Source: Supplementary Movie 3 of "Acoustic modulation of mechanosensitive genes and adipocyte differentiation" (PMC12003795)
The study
The authors emit audible-range sound (440 Hz, 14 kHz or white noise, at 100 Pa) directly into the culture medium of mammalian cells, using a vibrational transducer with a plastic diaphragm touching the medium. They ask whether and how cultured cells respond, looking at gene expression, cell shape and differentiation.

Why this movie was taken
It is the silent condition, with no sound emitted, for comparison with a matching movie of cells under 440 Hz sine-wave sound. The cells are living C2C12 mouse myoblasts expressing EGFP-Lifeact, a fluorescent label for filamentous actin, shown in greyscale (brighter means more label). Images come from a confocal laser-scanning microscope with a heated stage; the methods describe averaging three line scans and four z-stack projections to limit disturbance from vibration. One image per minute for 1 h (61 frames). Single panel, 173 by 173 pixels; no scale bar or clock is printed in the frames shown. No drug is mentioned for this movie.

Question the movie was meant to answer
Without sound, how do the cell's outline, edge and area behave over one hour?

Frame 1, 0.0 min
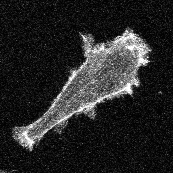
A C2C12 myoblast is a migratory muscle precursor whose outline is set by a balance within its actin cortex. At protruding edges, Rac and the Arp2/3 complex drive branched filament assembly that pushes the membrane outward. Along the flanks, myosin II pulls on actin bundles anchored at integrin adhesions and draws the edge inward. EGFP-Lifeact reports where filaments are dense, but not whether they are growing or contracting. This silent hour measures how much the cell remodels its edge and area unprompted, the baseline against which any effect of 440 Hz sound must be judged.

The cell is now spread, attached and elongated. Its broad end carries a ruffled, Lifeact-rich margin with several small lobes, and its narrow end flares into a smaller actin-rich fan, so both poles look protrusive and the direction of travel cannot be read from one frame. Between them, smooth, inwardly curved flanks are lined by dense actin cables, as expected of edges under tension between adhesions. Two thin, fainter sheets project from the lower flank, and a spike-edged projection stands at the shoulder on the opposite side, so protrusion is not confined to the poles. The interior has weaker, diffuse label without obvious thick stress fibres, although noise could hide fine ones.

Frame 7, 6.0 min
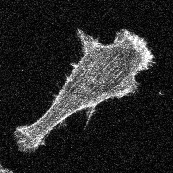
The myoblast is remodelling its edge minute by minute without sound, yet barely moving: both poles stay nearly in place while protrusions form and withdraw. At the broad end, several ruffling lobes merge into a more continuous Lifeact-rich band, probably because Arp2/3-driven assembly has become concentrated there. Beside it, small protrusions along the margin to the shoulder projection disappear, leaving a smooth concave arc, as expected where contractile actin spans two adhesions. A similar bay opens on the other side within the first minute and persists.

Along the lower flank, the sheet nearer the narrow end shrinks away after about 3 min. The other narrows, then becomes a thin spike reaching farther than the sheet did, so simple retraction cannot explain it; filopodium-like extension probably contributed. The narrow end's fan reshapes without withdrawing. Faint striations along the long axis hint at fine actin bundles inside the cell, though noise limits confidence.

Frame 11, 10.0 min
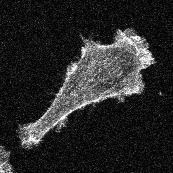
The myoblast keeps trading protrusions around its perimeter, with no net gain on one side obvious. The flank spike fades by 7 min and is gone by 8, leaving a smooth actin-lined arc. The shoulder projection briefly ruffles at its base, then shortens and breaks down to thin filaments by 10 min, probably because its tip adhesion let go and tension drew the membrane back.

Meanwhile, the lobe beside the broad end's bay pushes outward, and the bay's floor moves out with it. A small sheet regrows near the narrow end, about where one shrank earlier, perhaps because local Rac activation recurs there, and a Lifeact-rich bump forms on the opposite flank. The broad end's band now has an inner ridge behind an outer ruffle, consistent with folding back or rearward flow.

The narrow fan draws in slightly, weak evidence that this is the rear. A neighbouring cell's actin-rich edge is advancing toward it. The long-axis striations, clearest around 7 min, become hard to see, possibly through a focus shift.

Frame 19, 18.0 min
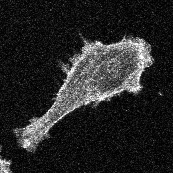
The myoblast is shifting where it protrudes while staying largely in place: activity at the broad end eases as the upper flank and narrow end become livelier. The broad end's ruffled band thins and its upper corner draws back, so protrusion there has probably fallen behind retraction. The lobe beside it draws in, re-extends by 13 min, then narrows to a corner between concave arcs, consistent with tension around a remaining adhesion.

The shoulder projection regrows into a small fan by 11 min, so its earlier breakdown was temporary, then condenses and thins to a filopodium-like spike. From 15 min small protrusions enter the adjacent bay, making it shallower, while the flank bump gives way to spikes and small sheets.

The small sheet near the narrow end is largely gone by 14 min, yet the narrow fan extends slightly and sprouts side ruffles, weakening the earlier hint that it is the rear. The neighbour's edge has pulled back without visible contact.

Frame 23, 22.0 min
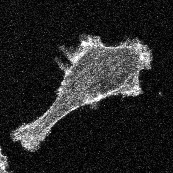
The myoblast now concentrates its protrusion along the upper flank and shoulder. The flank's small sheets expand into a broader lamella by 19 min and reach farther out by 21, consistent with a local burst of branched actin assembly. By 22 min much of this sheet is gone, leaving finger-like remnants and a Lifeact-rich band at its base, probably because retraction and rearward flow packed its actin against the cell body.

The shoulder spike persists at 19 min, then gives way to a ruffling fan that is widest at 21 and more compact at 22. The bay beside it becomes a smooth, actin-lined arc again, so its earlier partial filling did not last. On the opposite side, the corner keeps its place and becomes a triangular sheet with an actin cable along its inner boundary, suggesting a contractile bundle spanning behind a still-anchored tip.

The narrow end's fan reorganises into two rounded lobes and edges outward slightly. Both poles remain anchored, so this is redistribution of protrusion without clear travel.

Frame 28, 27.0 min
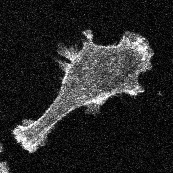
The myoblast renews protrusion at the broad end, reversing the earlier easing: its ruffled margin widens and pushes outward beside the still-smooth bay by 26-27 min, probably through renewed branched actin assembly. Here growth briefly outruns withdrawal, and the cell's footprint rises by about 6-7% between 22 and 27 min, most of it after 25. The triangular sheet is being absorbed into the cell body. Its inner cable fades at 23 min and is no longer distinct by 24, so that bundle was probably dismantled or spread out while the corner stayed anchored. Short spikes then sprout along the corner's lower edge and give way to a compact, Lifeact-rich tip.

The shoulder fan collapses by 24 min, then re-extends as a narrow stalk with a broader end, perhaps because only its tip keeps a hold. Sheets refill around the upper flank's fingers, and a lower-flank spike broadens into a small lamella.

The narrow end's two lobes merge into one Lifeact-rich fan with little net advance. Faint long-axis striations come in and out of view without clearly strengthening, so fine actin bundles remain only intermittently resolved.

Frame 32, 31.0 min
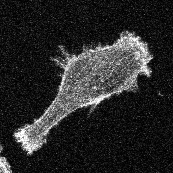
The myoblast is becoming more streamlined: attachments on both sides give way while its poles hold. Its footprint peaks near 28 min and falls about 6% by 31, so withdrawal now outruns growth. The shoulder projection thins to a spike by 28 min and is gone by 30, and the shoulder itself draws inward. The neighbouring bay flattens mainly because this corner retreats to the level of its floor, though small spikes then sprout along the straightened edge. The opposite corner also loses its hold: its compact tip shrinks to a point trailing thin filaments at 29 min, probably retraction fibres, before a faint sheet reappears by 31. The lower flank between the poles straightens along a dense actin cable, consistent with tension no longer held outward by that corner.

Flank sheets on both sides thin to spikes, while the broad end stays ruffled and forms a small lobe beside the retreating corner. Faint striations run along the long axis, consistent with fine actin bundles, but are not reliably stronger than before. The neighbour reaches forward at 30 min and partly draws back, without visible contact.

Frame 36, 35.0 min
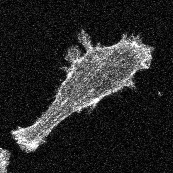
The myoblast regrows protrusions on the upper side that had just smoothed out, but elsewhere it keeps withdrawing, so the streamlining is only partly undone: its footprint bottoms at 34 min, about a tenth below the 28-min peak. At 32 min a rounded lobe with a Lifeact-rich rim swells from the straightened upper edge. It becomes ragged, spiky sheets by 33 and a narrow, finger-like projection by 35, with a concave arc re-forming toward the broad end. A ruffling lamella folding upward is the likelier origin; a bleb that rebuilt its cortex would look similar. The flank's old spikes shorten as its corner draws inward, then a rounded lobe grows beside them by 35.

On the opposite side, the corner's faint sheet extends to a point at 34 min, then shortens as the body beside it narrows. The broad end's neighbouring small lobe withdraws, leaving an actin-lined arc, probably under tension between the remaining adhesions.

The narrow fan splits into two lobes at 34 and rejoins, with little net advance. Striations in the tapering neck are clearer, supporting aligned actin bundles. Both poles still hold.

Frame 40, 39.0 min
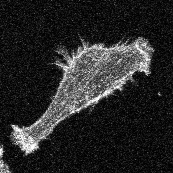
The myoblast turns its upper flank over from sheets to spikes while both poles hold. The shoulder's finger shortens by 36 min, and a broad lamella fills in around its base by 37. That lamella then withdraws, leaving a spike that is only a thin filament at 39. The rounded flank lobe breaks up, briefly returns at 38 and ends as a splayed set of filaments. Such rapid conversion suggests branched networks collapsing around stiffer filopodial or retraction-fibre bundles. The lobe's quick break-up into ragged sheets also favours a ruffle over a bleb.

The opposite corner swells into a compact, Lifeact-rich tip at 37 min, then is largely absorbed, so the lower flank straightens along its dense actin cable with short spikes. The broad end forms a rounded outer ruffle with a sharp inner ridge, again consistent with fold-back or rearward flow. Its lower tip extends slightly, sharpening the notch beside it.

The narrow fan becomes denser with little net advance. The neighbour's edge recedes overall, without visible contact.

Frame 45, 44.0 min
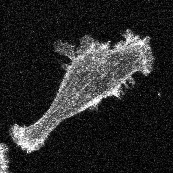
The myoblast swings back from spikes to sheets, so protrusion resumes along much of its upper side while both poles hold, and its footprint grows by about 7% from 39 to 44 min. The filament clusters first shorten, and by 41 min the edge between shoulder and broad end is pulled straight along a thin actin cable, probably under myosin tension. From 42 min a fringe of sheets grows beyond that cable, which lingers behind it and then blurs near the shoulder. By 44 min rounded lobes stand at the flank and shoulder. Their growth where filaments had splayed suggests that branched networks fill in between surviving bundles, the reverse of the earlier collapse.

The broad end loses its sharp inner ridge and extends its upper corner. The lower flank smooths briefly, then sprouts finger-like protrusions from 42 min. By 44 a compact, Lifeact-rich corner stands about a tenth of the cell's length nearer the neck than the earlier one, with fingers between it and the old site, so protrusion on this flank is not tied to a single spot. The narrow fan spreads sideways, notches at 42 and rounds up, with little net advance. The neighbour's edge changes shape nearby, still without visible contact.

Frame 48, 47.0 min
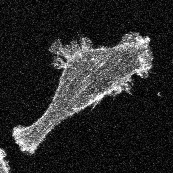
The myoblast gathers its upper-side protrusion into two clusters, at the shoulder/flank and the broad end, while the edge between them goes back under tension. The newly grown fringe there withdraws by 45 min, and by 46-47 a smooth, actin-lined arc spans the gap, so those sheets probably never gained lasting adhesions. The upper flank is nevertheless held farther out than before, and the cell body widens by roughly a tenth between 44 and 47 min.

At the flank, the lobe narrows to a pointed projection at 46 min, then broadens again. Short spikes just below it fill into a small sheet, and new sheet links the flank lobe to the shoulder lobe by 47, again consistent with branched actin filling in between bundles. The broad end's upper corner shoots out to a point at 45 min, withdraws within a minute, and a rounded ruffle follows beside it.

The lower corner's fingers turn over quickly, then merge into a more compact fringe. The narrow fan notches, rejoins and loses its side ruffle, drawing in slightly. Oblique striations sharpen in the body at 46-47 min, supporting fine actin bundles. Both poles hold.

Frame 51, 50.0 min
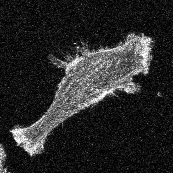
The myoblast abruptly lets go on its upper side: between 49 and 50 min it gives up about a tenth of its footprint, the largest one-minute withdrawal so far, while both poles hold. At the flank, one lobe has narrowed to a spike by 48 min while the shoulder lobe remains rounded. The shoulder lobe then collapses to filaments by 49, leaving faint remnants and a dense Lifeact band along the cell body at 50, consistent with branched networks retracting and packing their actin at the base. The cell body's upper edge moves in as well as its sheets, so adhesions along this side probably failed together and cortical tension pulled the edge back. A brief spike on the edge toward the broad end is gone within a minute, and the smooth arc returns.

The lower corner's fringe instead grows, near the earlier corner's place, into a sheet and then a rounded lobe that reaches farther out, beside an actin-lined arc, again suggesting local assembly next to an edge under tension. This gain is much smaller than the loss opposite. The broad end's lower tip draws back as its Lifeact band straightens. The narrow fan widens, growing a side lobe by 49 min and notching at 50, with only slight advance. Striations blur from 48 min.

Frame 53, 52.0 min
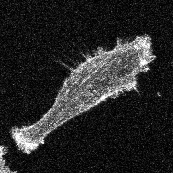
The myoblast finishes withdrawing its upper side, and the body itself narrows: its footprint falls another 9% in two minutes and its width is now about a third less than at 48 min, while both poles hold. The flank projection condenses to a bundle by 51 min and a faint filament by 52, probably a retraction fibre, as the upper edge draws inward and flattens the concavity toward the neck. The shoulder's filaments shorten to a few spikes. As this side comes in, the lower flank and neck shift slightly outward, as expected if the two sides had been pulling against each other, though active protrusion there could contribute. Small ruffles and spikes toward the broad end break up the smooth arc by 52 min, so tension there is only intermittently dominant.

The lower corner's lobe sharpens at 51 min, then loses its distinct shape and leaves a trailing filament. Its tip retracts only modestly; new sheet also fills the adjacent arc, so the cell body partly absorbs the lobe by growing around it.

The narrow fan's notch closes into a dense Lifeact band with little advance. Striations return, and by 52 min one longer line runs beneath the upper flank, probably an actin bundle aligned with the narrowing body, though a membrane fold is possible.

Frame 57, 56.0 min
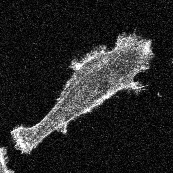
The myoblast reaches its smallest footprint at 53 min, about a fifth below the 48-min peak, then regrows protrusions on both sides and regains about 7% by 56 while its poles hold. The body stays narrow, so this is mainly new edge sheet rather than recovery of the earlier width. The flank filament disappears by 53 min. Along the upper side, spikes give way to small ruffles that form a lobe at the shoulder by 54 min, then spread into a fringe with a Lifeact-rich base, consistent with renewed branched assembly beyond the cortical cable. The broad end loses its pointed lower tip but builds a wide lamella on its upper side by 56 min, so its protrusion turns sideways rather than driving it forward.

The lower corner is almost smoothed away at 54 min, then throws out a broad sheet within a minute. By 56 min that sheet has narrowed into splayed filaments beside a deeper bay, again suggesting network collapse around bundles. A small sheet also grows on the neck's lower edge, near the narrow end.

The narrow fan loses its side ruffle with little net movement. The long line beneath the upper flank fades, so its identity stays unresolved.

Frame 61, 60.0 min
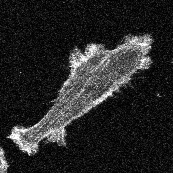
The myoblast ends the silent hour still trading protrusions around anchored poles. The lower corner briefly refills as a sheet at 57 min, then fades to a point with a trailing filament by 59. By 60 it is absorbed, straightening the edge and opening its bay, probably as adhesion there failed under cortical tension. Protrusion instead grows at the neck, where the small sheet widens into a larger fan, consistent with sustained branched assembly.

The upper flank's fringe thins to spikes, then rounds into two Lifeact-rich lobes by 60 min. The broad end's sideways lamella withdraws to an actin-lined edge, so it was short-lived, while its lower tip goes from spike to rounded lobe. The narrow fan notches and sends out a short point with little net advance. The line beneath the upper flank reappears among clearer striations, favouring an actin bundle over a fold.

Unprompted, this cell's edge turns over within minutes: in a typical minute it gains and loses nearly 5% of its footprint, of which noise could supply about 1.5%. Area swings by 10-20% over minutes, yet ends within about 2% of where it began. The cell finishes about 6% longer, with no clear travel.

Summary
The myoblast holds its shape through a contest at its edge. In cells generally, Rac and Arp2/3-driven branched actin pushes membrane outward, while myosin-tensioned cortex between integrin adhesions pulls it back. Lifeact shows only the filaments, so those roles are inferred here.

Both poles stayed nearly in place for the hour, while sheets, spikes and lobes came and went within minutes. The broad end ruffled throughout, easing around 18 min and renewing by 26-27. The upper flank built a lamella at 19-21 min, which collapsed to finger-like remnants by 22. Side protrusions were largely lost around 30 min, regrew by 33-35, splayed into filaments at 39 and filled in again by 44. The upper side then reached its widest at 48 min and gave way: by 53 the footprint had fallen by about a fifth and the body was about a third narrower. The lower corner grew and withdrew repeatedly, was absorbed by 60 min, and left a straighter flank. A new fan then stood on the neck. Between protrusions, the edge returned to smooth, actin-lined arcs, as expected under tension; in patterned U2OS cells such arcs form even without myosin IIA (PMC8391736), so an arc does not identify the motor.

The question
The movie answers it for this one cell. Without sound, the outline stays elongated and keeps its two poles, but the edge is far from still. Protrusions appear, change form and withdraw within one to a few minutes, as at 19-22, 31-35, 47-50 and 54-60 min. In a typical minute the cell gains and loses nearly 5% of its footprint, about 1.5% of which could be noise. Area shows no sustained trend, ending about 2% above its start, but it is not constant: it peaks near 28 and 48 min, dips near 17 and 34, and is lowest at 53. The cell ends about 6% longer. In the matching 440 Hz movie, a differently shaped cell enlarges by about 40% with proportionally slower turnover, near 3% per minute. One cell per condition cannot show that sound caused this. High Lifeact levels can also alter actin and slow migration (PMC6397297), so this is a baseline for labelled cells.

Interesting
First, the upper side let go almost at once. Between 49 and 51 min the cell lost more edge than in any other two minutes, and the lower flank shifted slightly outward as the upper edge came in. Probably several adhesions failed together and released tension across the body. Imaging paxillin with traction force microscopy would test this.

Second, protrusions recur at preferred sites, and sheets collapse into filaments that sometimes refill. The lower corner, shoulder and lower neck each regrew after withdrawal; the neck had a sheet at 0, 10 and 56-60 min. Collapse and refilling are clearest at 37-39 and 42-44 min. In rat fibroblasts, cycling lamellipodia help adhesions along filopodia mature (PMC4167701), so surviving bundles and adhesions might mark these sites. I am moderately sure; retraction fibres could look similar at one frame per minute. Faster imaging with fascin, Arp2/3 and Rac reporters, plus CK-666, could separate these.

Third, lines inside the body come and go, tending to be clearer in the second half and clearest at 60 min, as the lower flank straightens. Actin bundles may be aligning as the body narrows, but confidence is low: focus drift, folds or a response to repeated illumination could contribute. Full z-stacks, lower light doses and myosin inhibition would help.

